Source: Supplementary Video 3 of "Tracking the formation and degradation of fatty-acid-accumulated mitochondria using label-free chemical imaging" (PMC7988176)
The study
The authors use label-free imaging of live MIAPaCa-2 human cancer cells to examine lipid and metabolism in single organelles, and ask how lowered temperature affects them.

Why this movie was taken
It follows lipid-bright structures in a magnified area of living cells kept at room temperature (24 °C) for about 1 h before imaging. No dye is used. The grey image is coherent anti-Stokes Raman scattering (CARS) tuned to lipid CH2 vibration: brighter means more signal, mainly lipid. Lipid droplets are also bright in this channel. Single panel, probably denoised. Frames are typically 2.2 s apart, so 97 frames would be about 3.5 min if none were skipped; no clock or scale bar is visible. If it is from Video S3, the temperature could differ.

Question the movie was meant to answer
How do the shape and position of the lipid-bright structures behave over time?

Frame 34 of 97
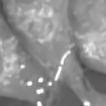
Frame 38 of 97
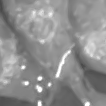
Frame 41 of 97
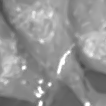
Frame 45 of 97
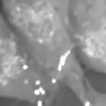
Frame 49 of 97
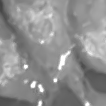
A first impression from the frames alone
Two lipid-loaded rods meet end to end, then slide side by side and stay overlapped without visibly joining. Seen: the gap between the rods closes by about frame 38. The straight rod's free end keeps advancing until about frame 44, the joint widens into a step, and a forked outline with two offset ends persists to frame 97. The curved rod's outer end hardly moves. Known: mitochondrial tips often fuse on meeting, and oil droplets are normally round. Inference: the rods may be fusion-incompetent lipid-loaded mitochondria, one rod moving on a track the other also lies on, or two organelles at different depths, perhaps in different cells. Free coalescing oil is a poor fit.

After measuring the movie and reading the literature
Two fat-rich rods slide alongside without visibly merging
In one encounter in chilled cancer cells, a fat-rich rod (probably a mitochondrion) moves up to another, slides about 3 micrometres and parks beside it, and no visible merging follows in the rest of the movie.

First, what could not be tested: no matrix dye, membrane marker or z-stack exists, so 'did not fuse' means only 'did not visibly merge', in one lasting encounter.

In cells chilled to about 24 C, two lipid-bright rods lie in line near a cell contact. Their gap closes at frames 36-38. The straight rod slides on, fast until about frame 44 and slowly afterwards, until it lies beside the curved one. The observation is right, except that the slide slows rather than stops. The movie is a denoised crop, but raw frames show the same slide and the same offset ends. Drift is under 1 px.

Two rigid rod copies taken before contact, only moved and rotated, explain about 91-94% of the variance through frame 97. The straight rod keeps its length (about 14, then 13 px), and most of the overlap is two rod-widths wide with near-equal peaks about 0.5 um apart. Summed signal at the end is close to that before contact. Against this, the lower part of the overlap loses its double profile after frame 69, area falls about 14%, saturation hides any cleft, and the two-peak statistic is not specific because single rods pass it too. No merged-object model was fitted. Two bodies at frames 45-68 is therefore firmer than at frame 97.

In another cell of the recording a brighter rod meets a fainter one at frames 57-58 and is gone by frame 59, the fainter rod remaining. It enters at the image edge and may only cross in depth. The one rewarming series opened gave no lasting repeat. In MOESM5 a rod folds and reopens, which the authors call fission and fusion; on their reading such rods can fuse.

The best reading is ordinary: a moving mitochondrion passes alongside another and parks. A shared track is inferred from the collinear approach and a faint line of unknown nature. Fusion incompetence is not supported. Mitochondrial identity rests on labels in other cells; stiff cold lipid bodies remain a lesser rival.

Fig. 1G pictures the event, but the text says only that rods are transported as whole units. Nearest outside paper opened: PMC3359327, on mitochondrial fusion, fission and kiss-and-run. What is left is one measured example of non-merging contact in the cold. It needs matrix photoactivation, z-stacks and encounter counts at 24 and 37 C.

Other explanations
1) Fusion into one forked mitochondrion, or late or partial fusion, about 15-20%. For: contact, smaller area, and the lower shoulder fading after frame 69. Against: no single-width tube forms and both outer tips persist.
2) Overlap at different depths or in different cells, about 20% (can combine with the best reading). For: one plane, 0.8 NA objective, near a cell contact. Against: both stay bright and in focus and end nearly parallel. Sum and maximum overlap models fit almost equally, so depth is undecided.
3) One folded rod, under 5%: two separate rods through frame 35.
4) Stiff (gel or crystalline) lipid bodies, 15-20%. For: straight, non-coalescing at 24 C, dots after rewarming. Against: other rods take MitoTracker and ATP-synthase label and are less CH2-rich than droplets; a MOESM5 rod bends sharply and recovers.
5) Denoising or display artefact, under 2%: present in raw frames.
6) Free coalescing oil: a poor fit, no rounding over about 60 frames.

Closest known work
PMC7988176 (source, opened): the same event pictured and rods said to move as whole units; the encounter is not analysed.
PMC3359327 (opened, passages; nearest outside paper): HeLa and MEF mitochondria followed in 3D, with fusion, fission and kiss-and-run. Same: live encounters of single mitochondria. Differs: labelled cells, no lipid-rich rods; lasting side-by-side contact without fusion was not in the passages read. What is left as new: one measured example, in chilled lipid-rich rods.
Openings only, not opened: PMC8802553 (cold-induced mitochondrial fission), PMC9783122 (clumping versus fusion in MFN2 mutants), PMC9938224 (liquid-crystalline cholesteryl-ester droplets, lead for rival 4).
From memory, untested: transient fusions often occur at side-by-side contacts.

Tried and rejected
Denoising artefact: rejected with raw frames. Drift or splice: rejected. Two-Gaussian BIC as proof of two rods: dropped, it also favours two peaks in single rods. Additive versus maximum overlap as a depth test: undecided (RMS 8.2-11.1 against 8.2-11.7). Bright chain at the right-hand cell tip: droplets, not a rod encounter. MOESM6 and 7: rods turn to dots, no rod pairs in the frames viewed. Searches for cold or lipid-loaded non-fusing mitochondrial pairs found none (titles and abstracts only).

